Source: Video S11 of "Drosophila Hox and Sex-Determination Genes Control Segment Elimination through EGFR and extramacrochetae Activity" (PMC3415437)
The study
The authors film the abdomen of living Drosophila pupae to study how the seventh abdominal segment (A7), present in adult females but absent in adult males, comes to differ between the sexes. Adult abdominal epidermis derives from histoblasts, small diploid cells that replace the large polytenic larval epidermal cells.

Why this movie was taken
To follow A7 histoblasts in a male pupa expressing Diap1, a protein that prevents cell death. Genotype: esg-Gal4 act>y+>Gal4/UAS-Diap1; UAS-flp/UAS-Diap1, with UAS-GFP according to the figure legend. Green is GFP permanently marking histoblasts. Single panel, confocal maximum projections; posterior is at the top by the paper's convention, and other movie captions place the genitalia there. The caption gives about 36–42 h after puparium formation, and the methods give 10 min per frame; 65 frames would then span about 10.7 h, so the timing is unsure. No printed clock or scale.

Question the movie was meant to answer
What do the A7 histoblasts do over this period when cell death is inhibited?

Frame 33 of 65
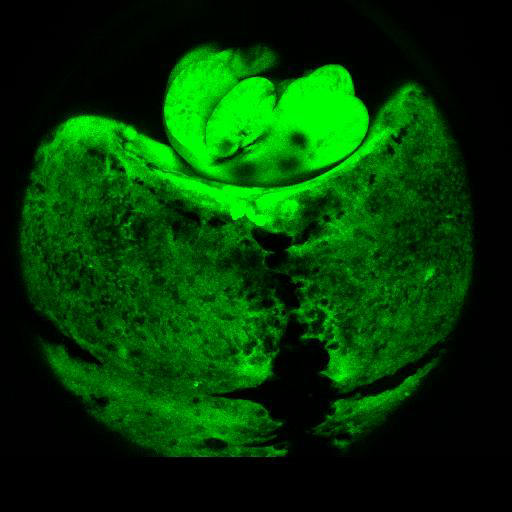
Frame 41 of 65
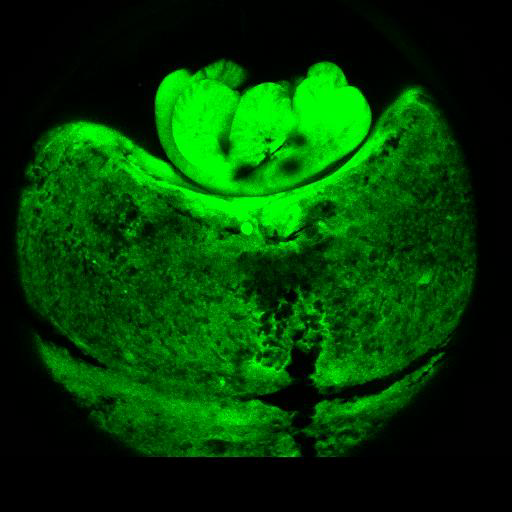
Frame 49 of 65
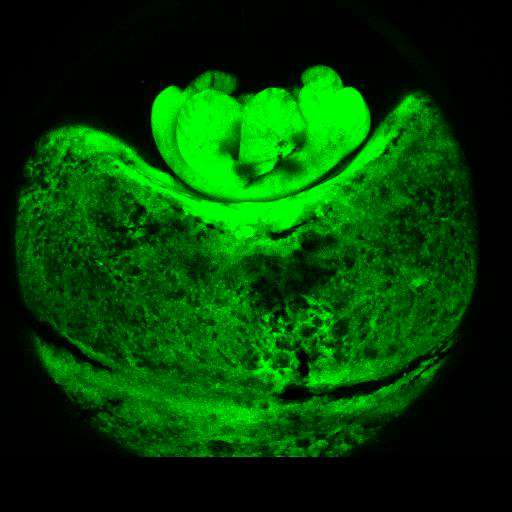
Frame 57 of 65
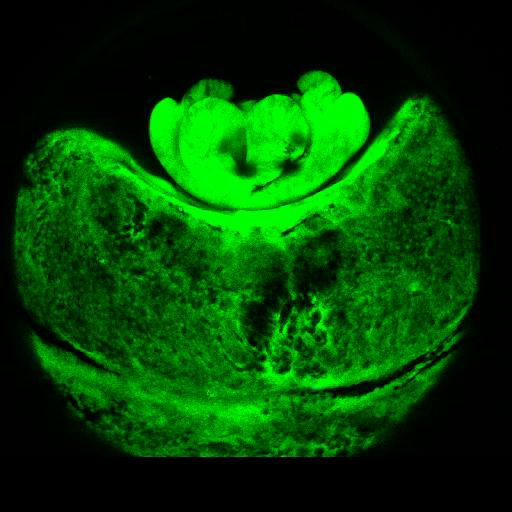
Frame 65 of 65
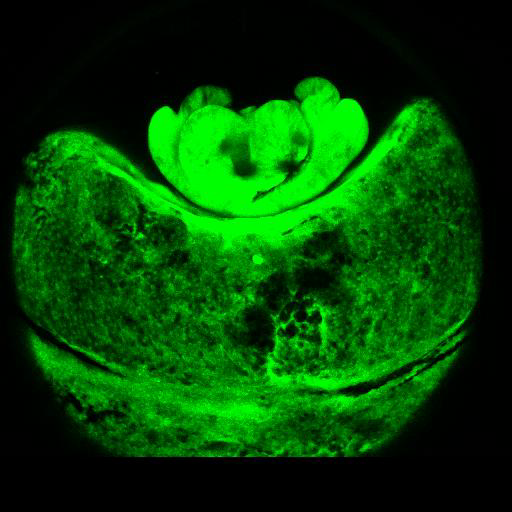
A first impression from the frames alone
Midline A7 shortening is one-sided: the genital margin advances while the border with A6 stays almost still. Seen: in the fixed close-up, the cleft marking the A6–A7 border keeps nearly the same position at frames 33, 49 and 65, while the genital margin moves steadily anteriorly and accounts for nearly all of the lost bridge depth. On the flanks earlier, both borders moved. Inference: the late midline phase looks more like the genitalia sinking into the abdomen and overriding or folding A7 than like A6 pulling forward into space left by lost A7 cells. Extrusion could still contribute if the genital ring takes up the slack. With caspases blocked, a mechanical tucking route would matter because it needs no cell death.

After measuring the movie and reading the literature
Genitalia move in to close the last gap
In three of four male fly pupae filmed late enough to compare, the edge next to the genitalia shifted forward while the sixth segment moved little or in the same direction, so the vanishing seventh segment closed mainly from behind; whether it folds, is extruded or only tilts out of view is untested.

In male flies the seventh abdominal segment vanishes in the pupa, even when cell death is blocked. The first reader noticed that late on, the midline strip of A7 narrows from one side only, and suggested that the genitalia tuck it under. Folding cannot be tested here: it needs z-stacks, tracked cells and more pupae.

The published stills of this movie label the segments. The true A6-A7 border is a small slit in front of the bright strip; the long cleft farther forward is A5-A6. Between frames 33 and 65 the genital groove advances 25-27 px and the A6 border moves 9-15 px the other way. Nearly all border movement is over by about frame 49-53. So the claim is right for the second half and wrong for the first, when both sides contribute about equally. The pupal case hardly moves, so drift is not the cause.

Of four males losing A7 that could be judged, three show margin-led late closure. In wild-type S12 the groove advances about 40 px while the A6 posterior band, after a small early shift, holds still. In wild-type S5, A6 first moves backwards; then in frames 45-65 the margin advances 44 px over nearly still tissue, and later both move the same way, the margin faster. S4 speaks against: its margin hardly moves and A6 does the moving (by eye). Also, in S12 the A5 band drifts anteriorly, so relative to A5, A6 does move backwards.

The paper says A6 cells 'seem to move backwards', and that the band fails to do so in emc mutants. In the image frame the wild-type band also barely moves late, as its Fig 4I arrows show. In the one emc male, which keeps A7, the groove still advances about 25 px, more slowly than in wild type. This hints that the advance is partly independent of A7 elimination, but with one pupa per genotype it is not established.

Printed sections of Diap1 males show the epithelium bending sharply round to the genital base, with a thick wedge of labelled cells below and no evident double-layered fold. That fits cells leaving the surface better than overriding, though a shallow tuck remains possible. Because A7 lies on a steep posterior face, tilt or retraction of the abdominal tip would also look like forward movement.

What is seen is a late asymmetry in three movies. Its cause is inferred: tip movement plus extrusion. The nearest paper is the source itself; the earlier male-A7 study could not be read. This is a modest correction to how the late movies are described, not a new mechanism.

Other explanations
1. Genitalia overriding or folding A7 (first reader), about 15% as the main route; untested here. For: steady late one-sided shift, A7 cells need not die. Against: printed sections of Diap1 males show one strip bending round the corner to the genital base, with a thick wedge below at 48 h and no obvious doubled fold; coarse, one pupa per panel, shallow tuck not excluded.

2. Extrusion of A7 with the genital ring drawn in, about 35% as sole driver. For: subepithelial cells in Fig 3F-I, delaminating cells in S10, faster groove advance in wild type (0.58 px/frame) than emc (0.41). Against: the advance persists in emc; n = 1 each, scales uncalibrated.

3. Projection effect: A7 lies on the steep posterior face, so tilt or retraction of the tip looks like forward movement. For: S11 flank outline at x 120 also moves 120 to 149 px. Cannot be excluded; probably contributes.

4. Stage drift: rejected for S11 and for S5 to f65; the late S5 check failed. In S13 two marks are static to 0.3 px in y at f41. In S12 one mark moved 10 px and another not, so up to a quarter of its shift is uncertain.

5. Wrong landmark (A5-A6 cleft): a real risk; the late result survives with the correct border.

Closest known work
PMC3415437 (opened; source) is nearest: same process and movies, A7 extrusion, delay with Diap1, A6 apparently moving backwards. What is left as new: the margin/border split with time (two-sided, then margin only), its presence in two wild-type movies, and the residual genital advance in one emc male.

PMC4682055 (opened, passages): genitalia rotation; A8 a continuous monolayer joined to A7 and genitalia, with A7 treated as an immobile outer border. It concerns rotation, about 24-38 h, before this window; no anterior shift described in the passages read.

PMC10937369 (opened, passages): atlas of pupal male terminalia; nothing in the passages found on shift relative to A6 or A7.

PMC4207640, PMC4538364, PMC8335404, PMC8967408: abstract openings only; no match seen. The earlier male-A7 study (reference 15) was not found by the search and not read, so novelty is provisional.

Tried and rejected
Patch correlation in S11 was too noisy at single sites; rough check only. Automatic band tracking in S12 locked onto green macrophages and was replaced by wide-median profiles over 9-frame blocks. Groove track at x 250 and slit tracks at x 276, 310, 318 in S11 jumped. S5 static-corner check failed after f65. S4 was read only from kymographs by eye. S10 shows no A6 border. Folding could not be tested from projections. Late emc case-mark registration was unreliable at f61 for one of two marks.

